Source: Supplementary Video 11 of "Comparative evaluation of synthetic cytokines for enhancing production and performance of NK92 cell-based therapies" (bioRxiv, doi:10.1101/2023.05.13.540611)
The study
The authors engineer the human natural killer-like line NK92 to make one of six synthetic cytokines, membrane-bound or secreted, and compare the cells' growth, activity against tumour cells and signalling to neighbours.

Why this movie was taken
It is one of a set of co-culture films, one per NK92 line, alongside K562-alone and empty-vector controls. Here the NK92 carry eIL12, a secreted single-chain fusion of IL12 p35 and p40. They were kept without IL2 for 1 day, then mixed with K562 tumour cells at about 3 NK92 per K562 in a 96-well plate. K562 express mScarlet-I (red); the NK92 vector carries mNeonGreen (green), though some NK92 may be unlabelled; DAPI (blue) marks cells with compromised membranes. Colours are inferred from the methods, as there is no caption. Single field, 10x objective, clock 0 to 4 h; the methods say 5 min imaging, but the 25 frames suggest about 10 min apart. No scale bar. The white boxes and open bracket shape are not explained.

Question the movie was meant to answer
What happens to the K562 cells and the eIL12 NK92 cells over 4 h together, and does DAPI staining change, where and when?

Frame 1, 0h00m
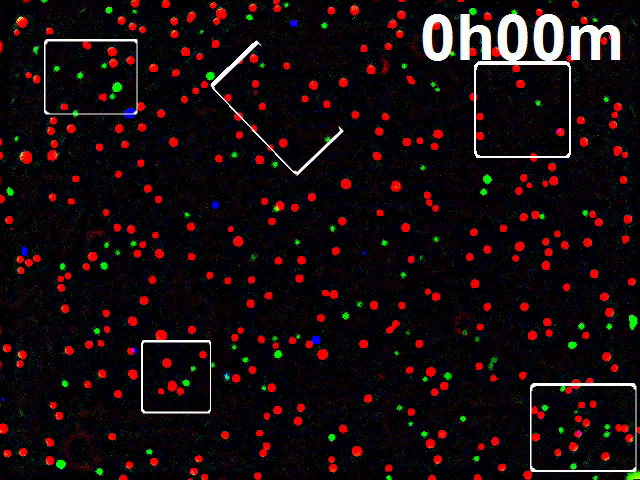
This co-culture pairs a killer with its prey. K562 are leukaemia cells that carry almost no MHC class I, so they give NK cells little inhibitory signal. NK92 typically crawl until they touch such a target, form a synapse and release perforin and granzymes. Perforin opens the target's membrane and granzymes trigger apoptosis, so DAPI can reach the DNA either early or only once the dying cell loses integrity. These NK92 secrete eIL12, which could act back on them through the IL12 receptor and STAT4, a pathway known to raise IFN-γ and cytotoxic machinery in NK cells. After a day without IL2, on which the parental line depends, the test is whether they still kill.

At the start, contact has barely begun. K562 lie scattered as round, mScarlet-filled, mostly single cells, with few NK92 touching them. The mNeonGreen-positive NK92 are dimmer and clearly fewer than K562, despite the 3:1 mix, so many effectors are probably unlabelled or too dim to see, and an apparently lone K562 may not be alone. DAPI marks only a handful of cells. Most lack mScarlet and are probably cells already dead at plating; a few coincide with or abut mScarlet signal. Nearly all K562 therefore begin with intact membranes.

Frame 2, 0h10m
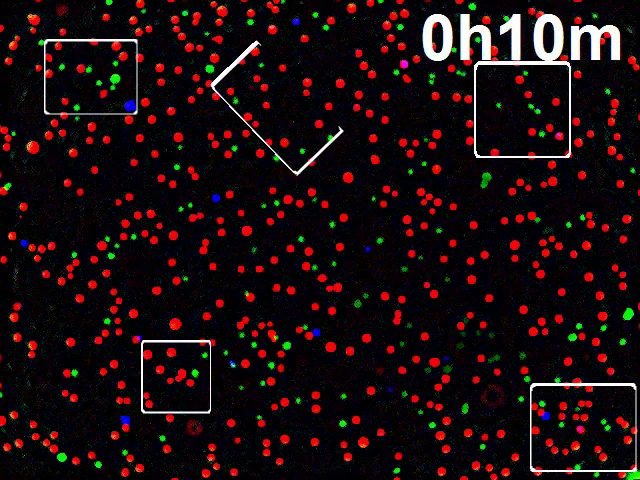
The co-culture is still settling rather than killing. More mScarlet-positive K562 and more mNeonGreen-positive NK92 occupy the field than ten minutes ago, far too quickly for division, so cells suspended in the medium are probably sinking onto the well floor. The faint mScarlet rings fit K562 still above the focal plane. Groups of neighbours have shifted together, which suggests drift in the fluid more than crawling. The low NK92 count at the start may therefore partly reflect cells that had not yet landed, as well as missing label.

This sedimentation brings killer and target into the same plane, and some NK92 now lie beside K562, but proximity alone does not show a synapse. The K562 remain round and mScarlet-filled. DAPI has gained only a few cells, including one mScarlet-positive K562 near the top edge. That cell could be an early perforin hit, but it could equally have arrived already damaged, since several DAPI-positive cells simply persist from the start.

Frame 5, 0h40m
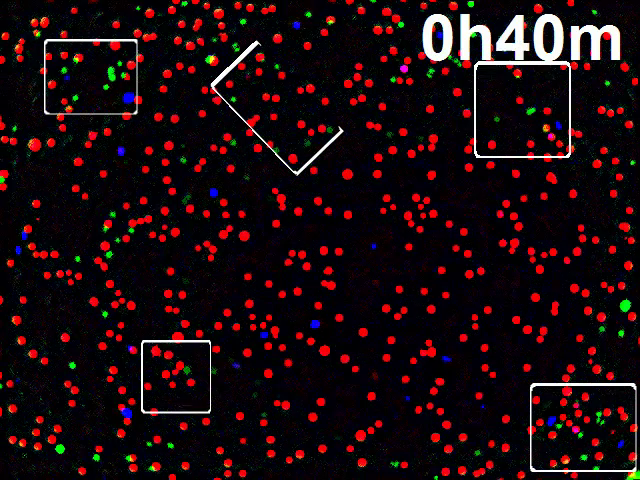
Contact is now forming, but there is no wave of K562 lysis. The faint mScarlet rings are gone, which fits settling being mostly complete. mNeonGreen-positive NK92 now overlap mScarlet-filled K562 at several places, including within the upper boxes and by the bracket's upper corner. These are probably early conjugates, though overlap alone does not prove a synapse.

A few more DAPI-positive cells appear, mostly without mScarlet, so they could be dying unlabelled NK92 or dead cells arriving late. Most K562 still exclude DAPI and stay round. One in the lower-left box has become ragged without DAPI, possibly early blebbing, which can precede membrane rupture.

mNeonGreen fades nearly in place across the central field but persists toward the edges. Matching DAPI uptake is absent, so mass NK92 lysis is unlikely; bleaching, focus or background correction could explain it. Fewer visible NK92 therefore need not mean fewer effectors, and killing by unseen cells remains possible.

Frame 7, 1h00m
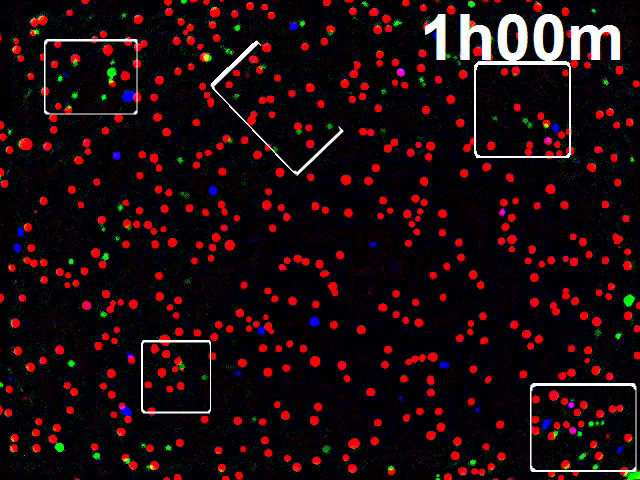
The first K562 membranes now appear to be failing, though only in scattered cells. DAPI coincides with mScarlet in a few more targets than at 0h40m, including one in the lower-right box among mNeonGreen-positive NK92, one in the right-central field and one toward the left edge. The last two have no visible NK92 touching them, so the killer may be unlabelled, may have detached, or the K562 may have died spontaneously. DAPI-positive K562 already present in the right-hand boxes still hold mScarlet 20 minutes later, so permeability to a small dye precedes any clear loss of the larger protein.

Contacts are proving durable: in the lower-left box an NK92 reaches a K562 by 0h50m and remains beside it, as expected of a conjugate, but that target still excludes DAPI. K562 in mid-field have lined up in short chains, possibly bridged by unseen NK92 or gathered by drift.

The ragged K562 noted earlier is rounder and DAPI-negative, which weakens the blebbing interpretation.

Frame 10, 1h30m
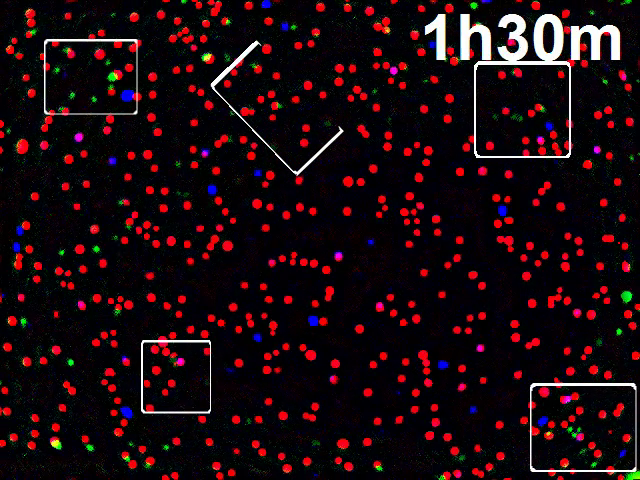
K562 killing is now picking up, as membranes fail in scattered targets across the field rather than from one focus. K562 positive for both mScarlet and DAPI rise from about six at 1h00m to about twenty, mostly from 1h20m, and several go from a faint to a strong signal within ten minutes.

The lower-left conjugate gives the clearest link to a killer: the K562 held by an mNeonGreen-positive NK92 since 0h50m first admits DAPI at 1h20m and brightens by 1h30m. A lag of about 30 minutes would fit granzyme-driven death ending in membrane failure better than immediate perforin lysis, though the hit itself is invisible. Other K562 overlapping NK92, such as the one left of the bracket, still exclude DAPI, so contact alone is not enough.

The right-central K562 completes the sequence, losing its mScarlet over 20–30 minutes as DAPI intensifies, probably by protein leakage. The left-edge one still retains mScarlet, so leakage rates vary.

Many newly permeable mid-field K562 have no visible NK92 beside them. Spontaneous death is unlikely to explain them, because in the K562-alone film almost no mScarlet cell has taken up DAPI by this time; unlabelled killers are the likelier cause. Labelled NK92 show no clear DAPI uptake.

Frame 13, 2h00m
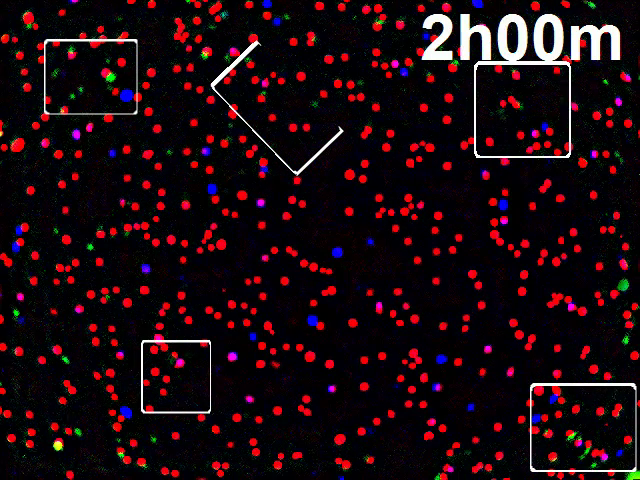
K562 death is spreading as separate hits: more mScarlet-filled targets admit DAPI, while the large majority still exclude it. A second traceable contact supports NK92 killing. Inside the bracket, a K562 held by an mNeonGreen-positive NK92 since 1h10m takes up DAPI faintly at 1h50m and strongly at 2h00m, a lag of about 40 minutes. By 2h00m the NK92 has let go and touches the next K562, which still excludes DAPI, as a killer moving on would. The conjugate just left of the bracket shows no clear uptake, so the delay differs between contacts.

What follows membrane failure also varies. The permeable mid-field K562 loses most of its mScarlet within ten minutes, leaving a larger DAPI-filled body, as abrupt swelling and lysis would. A left-central K562 first takes up DAPI at 1h40m and is mostly drained by 2h00m, yet the lower-left conjugate's target retains mScarlet about 40 minutes after its first uptake. Small and large membrane lesions could explain this spread. Loss of mScarlet means counting only double-positive cells would miss completed deaths.

NK92 in the lower-right box look elongated among dying targets, perhaps crawling. Near the top edge, an mNeonGreen-positive NK92 that had touched a K562 at 1h30m–1h50m begins to stain with DAPI at 2h00m while keeping its mNeonGreen, the first sign that an effector's own membrane may be failing.

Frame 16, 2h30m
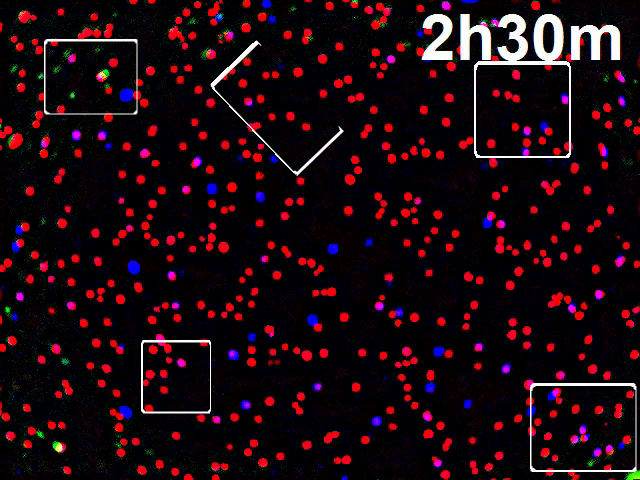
Membrane failure keeps spreading, and labelled NK92 sit at several of the new deaths. In the lower-right box, mNeonGreen-positive NK92 still press against K562 at 2h10m–2h20m, and by 2h30m a tight group of mScarlet/DAPI double-positive targets occupies that spot. In the upper-left box, two K562 held by NK92, one since 0h30m and one since 1h10m, stain clearly by 2h30m, so these contacts took roughly two hours and 80 minutes to end in membrane failure. mNeonGreen drops abruptly across the field at 2h30m and the same step occurs in the K562-alone film, so fainter NK92 there need not have left or died.

One effector is losing its own barrier: the top-edge NK92 gains DAPI strongly through 2h20m while still mNeonGreen-positive.

Other K562 die singly, mostly without a visible partner, and most still exclude DAPI. The left-central K562, already drained at 2h00m, enlarges sharply by 2h20m, so its protein loss preceded swelling, probably as nuclear and membrane control collapsed. Another, below the bracket, loses mScarlet over about 20 minutes. The lower-left conjugate's target still retains its protein 70 minutes after first uptake, suggesting a smaller or partly resealed lesion.

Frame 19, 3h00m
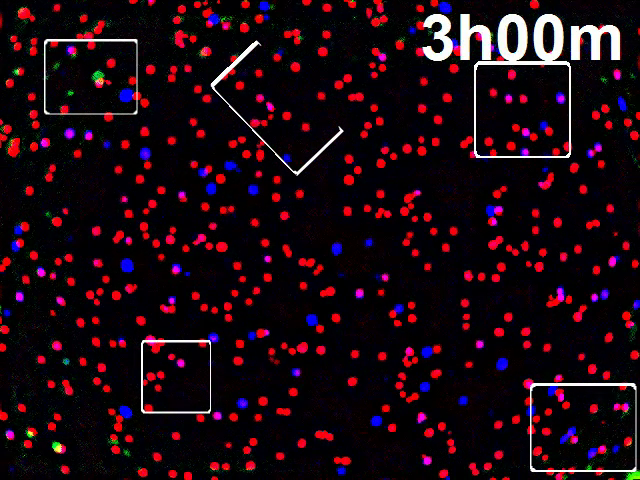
Killing is entering a later phase: new K562 membranes still fail, while more of the earlier victims lose their contents. A permeable K562 above the lower-right box goes from mScarlet/DAPI double-positive to an enlarged, DAPI-only body by 2h40m, the same abrupt lysis seen mid-field. The lower-left target still holds mScarlet 100 minutes after first uptake. New DAPI uptake includes K562 in the upper-right box, while most targets still exclude it.

Inside the bracket, the K562 that the NK92 moved onto at 2h00m–2h20m is also DAPI-positive by 3h00m, so one NK92 may have killed two neighbours in turn. In the upper-left box, the bright NK92 lies over the K562 it has held since 1h10m, and DAPI is strong there at 2h40m–2h50m. Beside it, a smaller K562 touched by a second NK92 shrinks by about a third, takes up DAPI and sheds mScarlet pieces, probably granzyme-driven fragmentation.

An effector has died: the top-edge NK92 loses its mNeonGreen between 2h40m and 2h50m and swells to about twice its stained area as a DAPI-only body. Left of the lower-left box, another NK92 carries weak DAPI but keeps mNeonGreen. NK92 signal is visible again beside the dying lower-right group at 2h40m–2h50m, so those killers had not left for good.

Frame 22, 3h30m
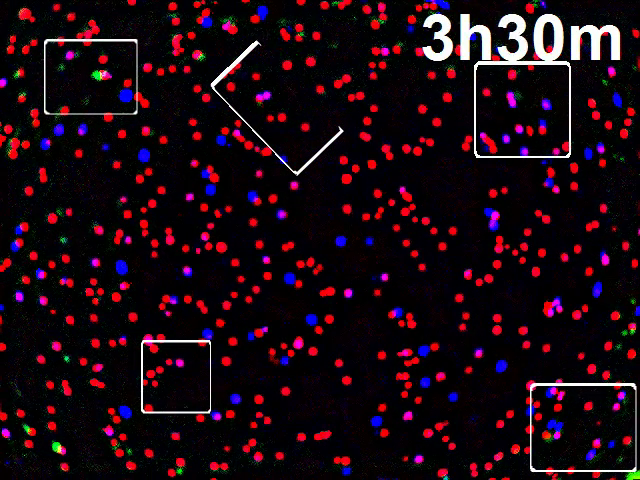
K562 death continues as scattered hits, with earlier victims still emptying. The clearest killer remains the bright mNeonGreen-positive NK92 in the upper-left box: it stays attached to the K562 it has held since 1h10m, whose exposed side is strongly mScarlet/DAPI double-positive by 3h20m. The NK92 body shows no clear DAPI, consistent with a killer surviving the attack. Near the lower-left corner, a second long contact, also held since 1h10m, shows DAPI climbing gradually on the side of the K562 facing away from the NK92, so it is the target that has become permeable.

Below the bracket, a K562 that excludes DAPI at 3h10m looks ragged with first uptake at 3h20m and stains strongly by 3h30m, without a visible partner. That sequence suits apoptosis ending in membrane failure. Two permeable K562 below the upper-left box lose most mScarlet, whereas the lower-left target retains it 130 minutes after uptake.

A large DAPI-only body appears mid-field at 3h20m, but its intact K562 neighbour persists and the body shifts, so it probably drifted in rather than lysed there.

The NK92 left of the lower-left box still carries weak DAPI without losing its mNeonGreen, so its membrane may be only partly compromised. Most K562 still exclude the dye.

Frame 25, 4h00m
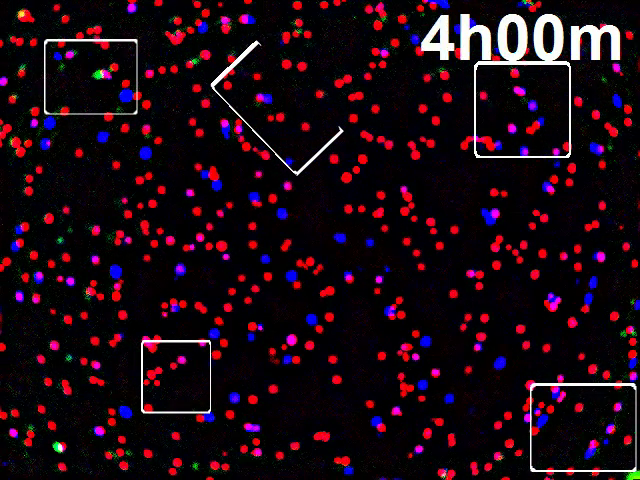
The eIL12 NK92 culture is still killing at the end of the film, with more victims emptying. Below the bracket, a permeable K562 has lost nearly half its mScarlet by 3h40m and is DAPI-only by 3h50m. Inside the bracket, one of the paired targets drains over about 30 minutes while the other keeps its mScarlet. The lower-left target still retains its protein 160 minutes after uptake.

In the upper-left box, the NK92 remains attached to its DAPI-positive target almost three hours after first contact, so this killer has not visibly detached. The lower-left corner contact has lasted equally long, and DAPI there is now strong over the target.

The elongated DAPI-only body above the lower-right box separates into two. Two double-positive K562 lay together at this spot an hour earlier, so these are adjacent corpses moving apart, not division.

Most K562 still exclude DAPI after four hours: roughly a fifth to a quarter of the mScarlet-positive cells are double-positive. In the K562-alone film almost none are, so the death depends on the NK92. The film gives no evidence of a gain from eIL12, because the secreted-backbone control loses at least as large a share of K562 and also shows more labelled NK92.

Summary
NK92 kill by gripping a target and releasing perforin and granzymes; K562, nearly devoid of MHC class I, inhibit them little. Here eIL12 could sustain the killers through STAT4, though the film shows no signalling. During the first 10 minutes cells were still settling, and nearly all K562 held mScarlet and excluded DAPI. Contacts with mNeonGreen-positive NK92 formed by 0h40m, with little new death. Scattered K562 membranes began failing around 1h00m, and the rate rose from 1h20m. One K562 held by an NK92 since 0h50m first admitted DAPI at 1h20m; contacts in the bracket and upper-left box took about 40 minutes to two hours, suggesting delayed, probably granzyme-driven death. Single targets kept failing until 4h00m, with a cluster in the lower-right box where NK92 had gathered. Many victims lost mScarlet and became DAPI-only bodies, some enlarged. At least one labelled NK92 also died, between 2h00m and 2h50m. Most K562 still excluded DAPI at 4h00m.

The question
Largely answered. DAPI-positive cells rise from about 10 at 0h00m and 20 at 0h40m to about 65 at 2h00m, 115 at 3h00m and 140 at 4h00m, scattered across the field. About 90 are mScarlet-positive at the end, and others have become DAPI-only. The K562-alone film stays at about 10 DAPI-positive cells with almost none holding mScarlet, so the death depends on NK92. The best contacts are lower-left (0h50m–1h30m), the bracket (1h10m–2h00m), upper-left (1h10m–4h00m) and the lower-left corner (1h10m–4h00m). NK92 mostly exclude DAPI, but the top-edge one stains from 2h00m and loses its mNeonGreen by 2h50m; many effectors may be unseen. No benefit of eIL12 is shown: the secreted-backbone film has at least as large a double-positive share, with more labelled NK92 and possibly different display scaling.

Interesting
1. Permeable K562 empty at very different rates: one mid-field cell lost most mScarlet within 10 minutes, while the lower-left target kept it 160 minutes after DAPI uptake. Lesion size or membrane repair may differ. The difference is clear, the cause a guess. Test with dextrans of graded size, a caspase reporter and calcium chelation to block repair.

2. Some NK92 stay and some move on. The upper-left and corner NK92 remain on their targets for nearly three hours, while the bracket NK92 leaves as its target stains and touches a neighbour that is permeable by 3h00m. In chromium-release assays NK-92 killed about 2.7 K562 each in 8 h [PMC8976335], so slow detachment could limit serial killing. Confidence is low, from three contacts. Test by tracking uniformly labelled NK92 at one-minute intervals, with and without eIL12 or caspase inhibition.

3. The top-edge NK92 dies after touching a K562: DAPI enters at 2h00m, and by 2h50m mNeonGreen is gone and the stained body is about twice as large. IL2 withdrawal, damage during killing or attack by another NK92 could each explain it. The death is clear, the cause unknown. Test with NK92-alone films, IL2 rescue and a second constitutive label. The general mNeonGreen fading is not such evidence: the secreted-backbone film shows the same central loss, and the step at 2h30m occurs even without NK92.

